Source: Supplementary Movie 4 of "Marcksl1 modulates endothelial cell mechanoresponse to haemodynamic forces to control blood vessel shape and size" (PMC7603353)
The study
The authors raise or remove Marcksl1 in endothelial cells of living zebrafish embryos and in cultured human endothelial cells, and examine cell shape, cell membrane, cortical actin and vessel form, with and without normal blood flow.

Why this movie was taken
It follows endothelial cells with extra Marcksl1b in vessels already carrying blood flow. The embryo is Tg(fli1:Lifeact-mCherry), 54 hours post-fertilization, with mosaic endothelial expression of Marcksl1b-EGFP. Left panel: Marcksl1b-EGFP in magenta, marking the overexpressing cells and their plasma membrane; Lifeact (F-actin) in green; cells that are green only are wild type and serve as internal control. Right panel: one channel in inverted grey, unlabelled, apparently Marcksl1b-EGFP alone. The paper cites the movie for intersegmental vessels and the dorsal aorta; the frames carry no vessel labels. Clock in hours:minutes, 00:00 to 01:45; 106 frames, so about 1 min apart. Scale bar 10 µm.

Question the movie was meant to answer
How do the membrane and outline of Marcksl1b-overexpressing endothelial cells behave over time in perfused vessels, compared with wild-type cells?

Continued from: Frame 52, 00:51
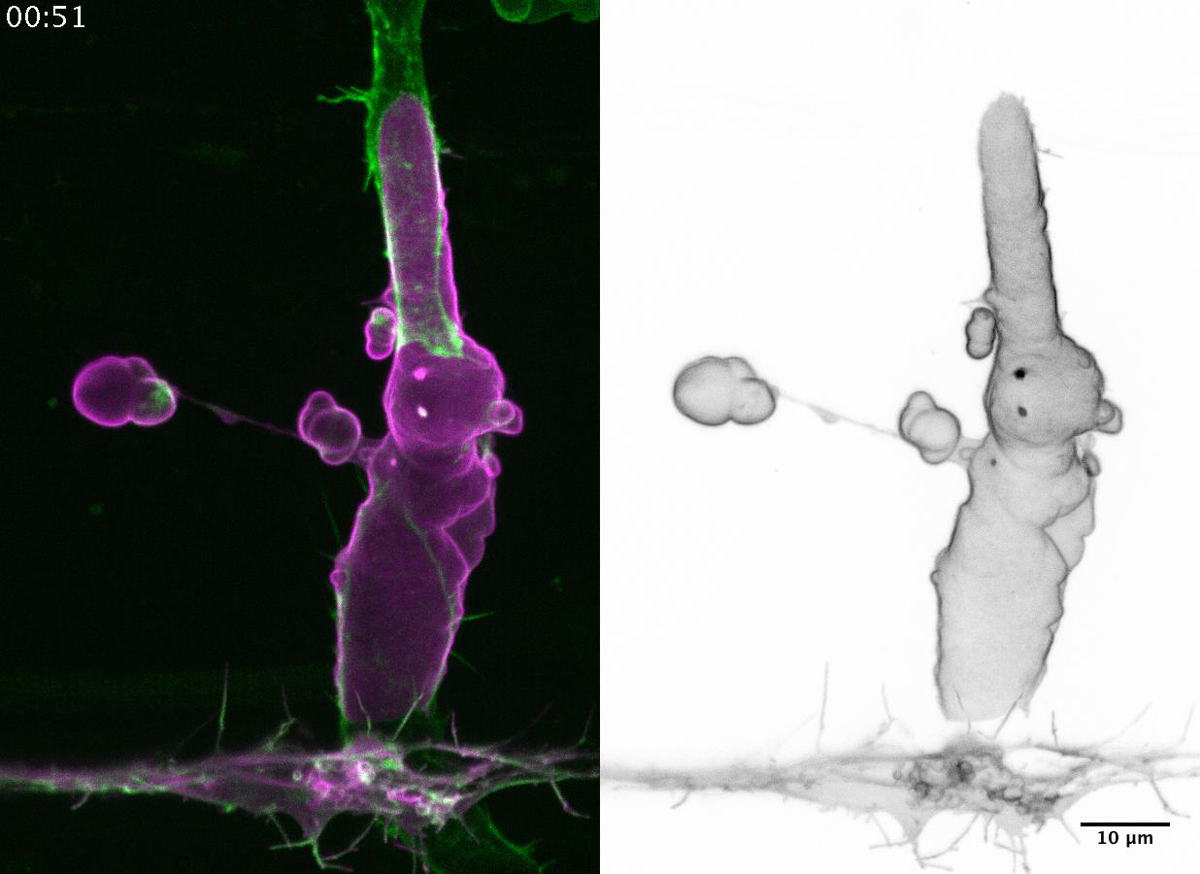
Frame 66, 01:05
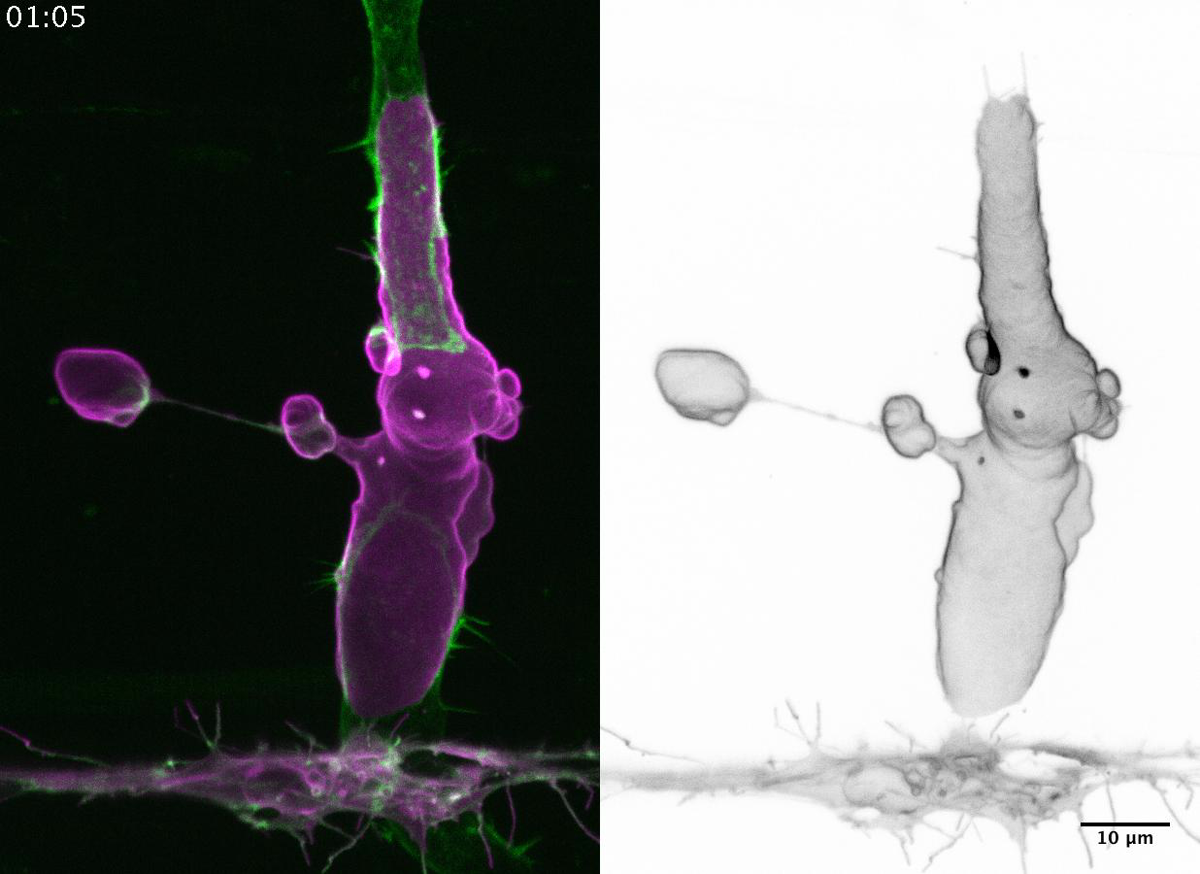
The overexpressing endothelium runs the new bleb beside the balloon stalk through repeated cycles. By 00:53 it is one sac about 8 µm long with Lifeact toward its tip. At 00:54 it opens into a smooth cone that runs into a Lifeact-rich stretch of tether, and a minute later a rounded sac is back. That sac shrinks to small Lifeact-rimmed spheres and is a cone again at 01:00; another Lifeact-poor sac fills the site by 01:02 and is two-lobed by 01:05. Retraction therefore probably leaves the cortex there weak, although actin gathers at the tether's root each time.

The sphere on the stalk travels about 7 µm toward the vessel by 01:00, so the tether may carry material back. The large balloon stays attached and keeps remodelling. Where the small one meets the vessel, Marcksl1b-EGFP becomes dense, probably as membrane folds up.

The crossing Marcksl1b-EGFP cell shows a 4–5 µm sphere at 00:57 whose Lifeact lies mostly inside it; Lifeact covers the rim by 00:58, thickens as the sphere shrinks by 01:00, and the sphere is gone by 01:03. This order favours a bleb, though a large vacuole remains possible.

The lower end recedes slightly more. The spikes on the lower tube lack Marcksl1b-EGFP, so they probably belong to the wild-type neighbour sharing that wall, whose junction may be the arching Lifeact line.

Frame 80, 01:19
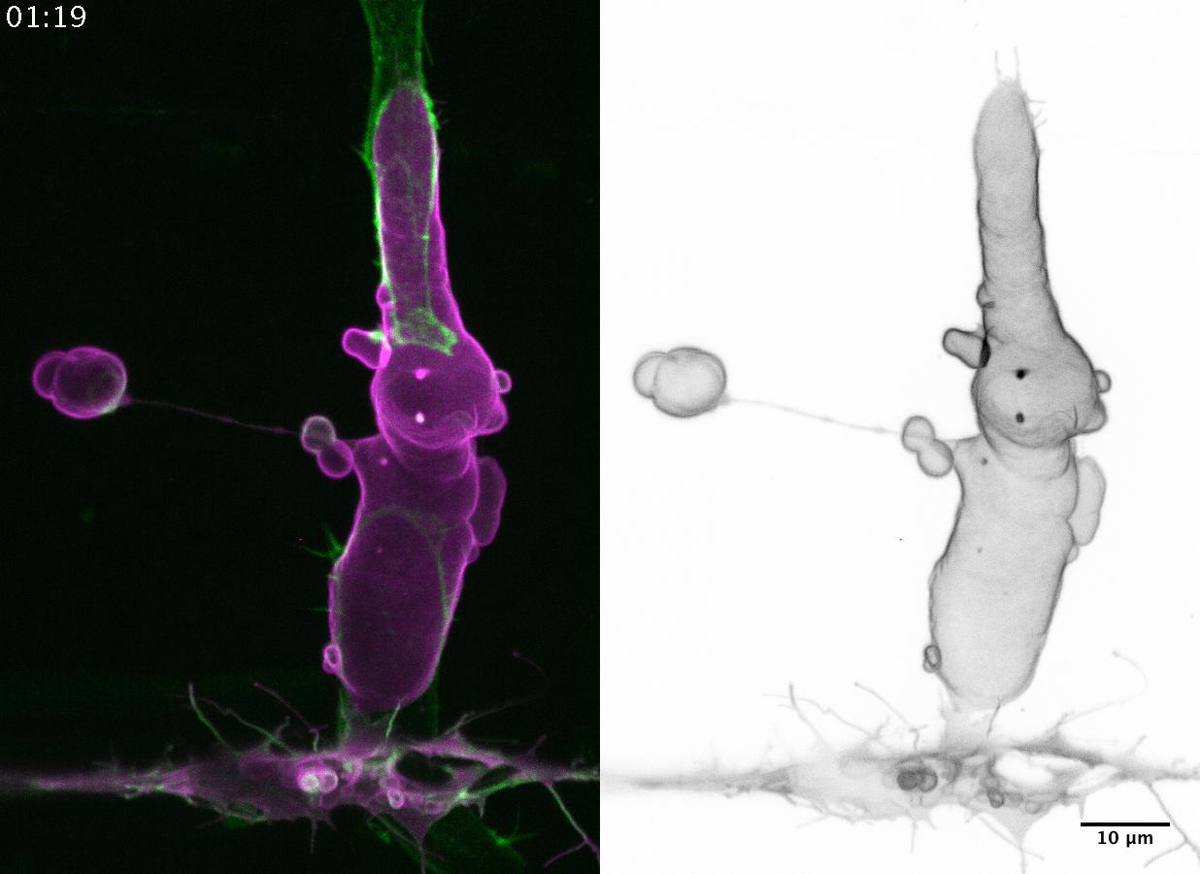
The overexpressing endothelium runs another fill-and-squeeze cycle at the stalk base. The two-lobed bleb opens into a sac broadly joined to the tube by 01:07 and into a smooth cone at 01:08–01:09, swells out again at 01:10, shrinks by 01:12 to a Lifeact-rimmed sphere, then re-expands into two lobes by 01:15. By 01:19 the outer sphere carries more Lifeact than the one beside the vessel, so actomyosin probably supports one compartment while fluid fills the other.

The neck above the bulge widens again, from about 12 to nearly 15 µm, and merges into the bulge's shoulder.

The tether now stretches from about 15 to 19 µm and looks thinner as the large balloon moves about 3 µm outward. The bulge itself stays still, so whole-field drift does not explain it; since the start, the balloon's centre has moved from about 25 to 38 µm from the bulge. Surrounding tissue may pull on a weakly supported membrane thread. The balloon keeps changing lobes.

Small blebs come and go along the lower tube within minutes, its middle still holding calibre, while nearby Lifeact-only spikes withdraw and regrow. The crossing Marcksl1b-EGFP cell gains a lasting cluster of Lifeact-rimmed spheres from 01:07, alongside long filopodia. Their repeated shape changes favour blebs over a single vacuole, though internal vesicles remain possible.

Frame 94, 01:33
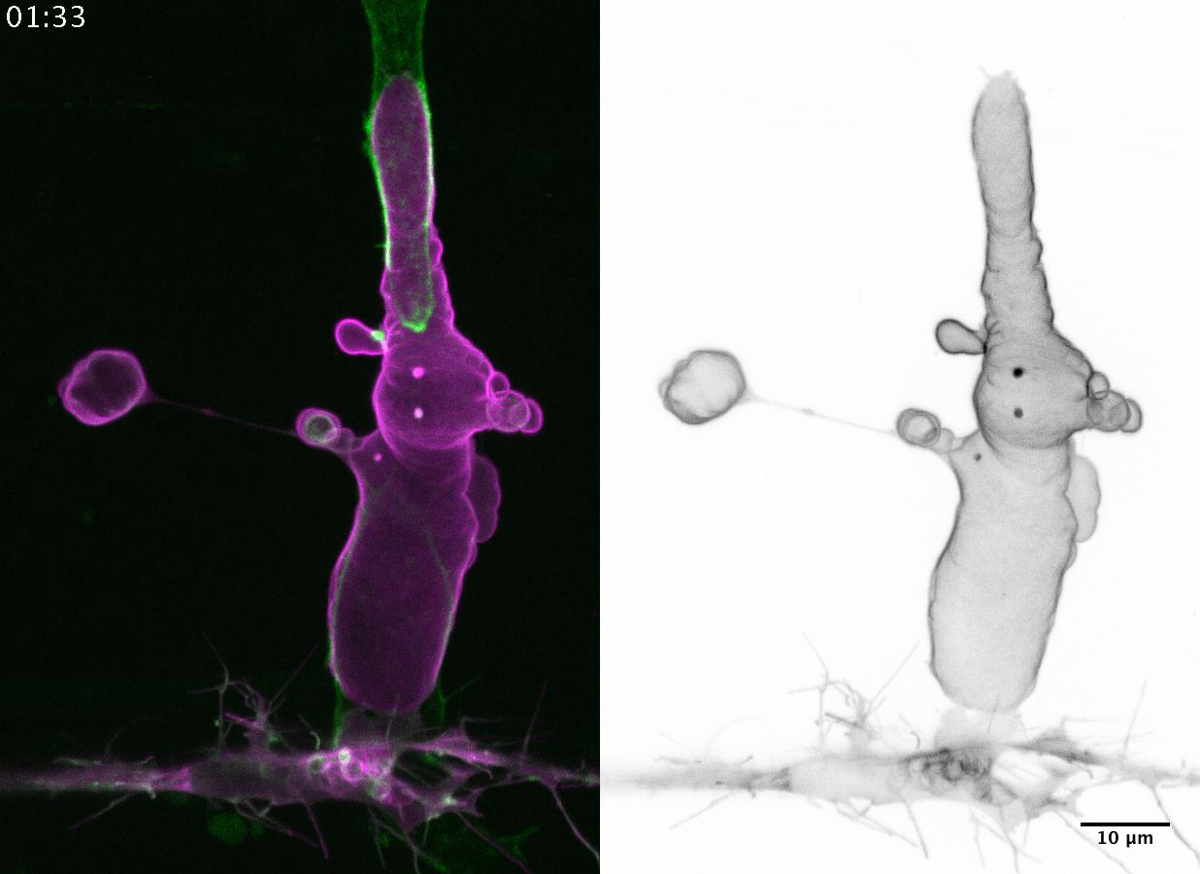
The overexpressing endothelium now shows a cortex rebuilding in quick rounds at the stalk base. The outer sphere's Lifeact concentrates into a bright core by 01:26, inside a Lifeact-poor membrane sphere. It spreads around the rim by 01:28, and by 01:31 a small Lifeact-rich sphere abuts a fresh Lifeact-poor one. Probably an actomyosin shell contracts inward while fluid refills the membrane outside it.

The large balloon is a smooth sausage at 01:21, two spheres at 01:22–01:23, then a roughly 9 µm body with many shallow domes from 01:26. Its tether shortens by about 2.5 µm, so the earlier stretch was partly reversible, through tether tension or tissue movement.

Blebs beside the bulge nearly flatten by 01:24, then regrow into a cluster, and more small ones appear along the upper flanks from 01:30. There, a Lifeact-rich border, probably a wild-type neighbour's edge, narrows and withdraws 2–3 µm, so contact remodelling may contribute. The neck beneath that border narrows by about 2 µm, so it can shrink as well as open, while the middle of the lower tube keeps its calibre. The lower flank bleb retracts. The crossing cell's spheres clump by 01:24 and re-form, further favouring blebs.

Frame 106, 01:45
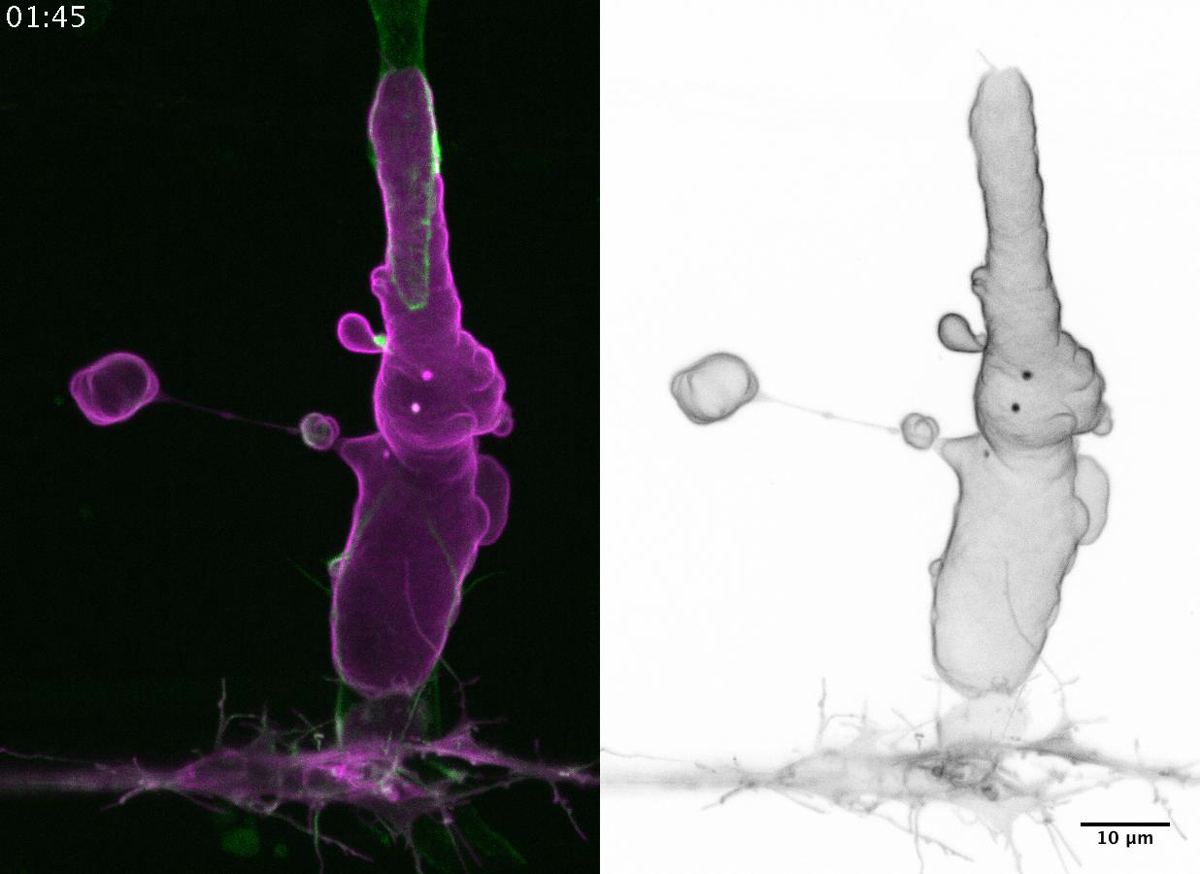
The overexpressing endothelium turns its stalk-base bleb into a bead on the tether. The bleb's Lifeact-poor link to the vessel is gone by 01:37, when a dumbbell with Lifeact mainly in one lobe sits beyond the smooth cone. Lifeact condenses into a core by 01:41, and by 01:45 a bead of about 4 µm remains, so contraction may have squeezed fluid out along the tether.

The small balloon instead stays one teardrop with persistent Lifeact at its neck, which may restrict refilling. Beside the bulge, blebs shrink, refill and settle into broad domes by 01:45, while the crossing cell's spheres collapse into an actin-rich clump by 01:37.

A fine Marcksl1b-EGFP process extends from the upper tube by 01:39 and is gone by 01:45, possibly a filopodium. The neighbouring Lifeact border withdraws about 2 µm more, widening the zone where Marcksl1b-rich membrane is exposed. Lifeact-only endothelium still makes spikes without clear blebs, though its actin signal has faded. The middle of the lower tube keeps its calibre, so membrane instability here is local to Marcksl1b-rich cells, which fits local cortical weakness without proving it.

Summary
Endothelial cells normally hold their shape against blood and cytoplasmic pressure with cortical actin tethered to the membrane. Here the Marcksl1b-overexpressing cell, probably in an intersegmental vessel, already bore blebs and stalked balloons at 00:00 and blebbed outward throughout. Lifeact-poor membrane swelled within a minute or so, then Lifeact appeared at the rim and the bleb shrank or divided. At the balloon stalk's base a bleb appeared at 00:49 and flattened to a cone at 00:54, 01:00 and 01:08, refilling within about two minutes each time. This order suggests membrane detachment, cortex reassembly and actomyosin contraction. Myosin was not labelled here, but in a companion recording Myl9b-EGFP gathers at the necks of such blebs. The filling fluid is unknown; blebs in another companion recording contain lumen dextran, so plasma is possible. The large balloon stayed tethered and kept changing lobes, while the small one was drawn to the vessel by 00:41.

The cell's outline changed too. The neck above the bulge opened from about 6 to 12 µm by 00:48 and nearly 15 µm by 01:15, then narrowed by about 2 µm. The upper tube widened from about 5–6 to 7.5–8 µm, and the lower end rounded and receded about 3 µm between 00:35 and 01:10. The middle of the lower tube kept its calibre.

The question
The movie answers much of it. The overexpressing cell's membrane is unstable, repeatedly forming rounded, often multilobed blebs that inflate, gain Lifeact, retract and recur (00:00, 00:25, 00:41, 01:19, 01:45; an abrupt onset is at 00:48–00:49). Its outline also widens, narrows and rounds, while Lifeact-only endothelium made filopodia without clear blebs.

The comparison has limits. Wild-type cells carry no membrane marker here, so a Lifeact-poor bleb on them could be missed, and Lifeact fades to less than half. The study's membrane-labelled control vessel helps: over three hours it stays smooth, with no visible bleb. This is one vessel, without visible flow, a before-expression view or an EGFP-only control. The crossing cell expresses Marcksl1b-EGFP and makes both filopodia and bleb-like spheres, so the protein does not replace one with the other.

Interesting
1. Two bright Marcksl1b-EGFP spots persist in the rounded bulge from 00:00 to 01:45. The bulge may be the nuclear region and the spots nucleoli; the basic effector domain of the related protein MARCKS can act as a nuclear localization signal in glioma cells (PMC4607481). Moderately sure; co-label with a histone and fibrillarin, and compare a Marcksl1b mutant lacking basic residues.

2. The large balloon keeps remodelling for 105 minutes on a long thin tether, sometimes in rounds two to three minutes apart, while its centre moves from about 25 to 38 µm from the bulge by 01:20 and partly back. It may hold enough actomyosin to cycle without the cell body. I am sure of the cycling, unsure of independence; cut the tether by laser, photobleach the balloon to test exchange, and inhibit myosin.

3. The cell's boundaries shift as its neck opens. A Lifeact-rich border, probably a wild-type neighbour's, uncovers one flank from about 00:27 to 00:51, then withdraws 4–5 µm after 01:19. This could be junction remodelling, rounding under tension, or release from a stiffer neighbour. I am fairly sure of the movement, not the cause; image VE-cadherin or ZO-1 with a lumen dye, with and without flow.

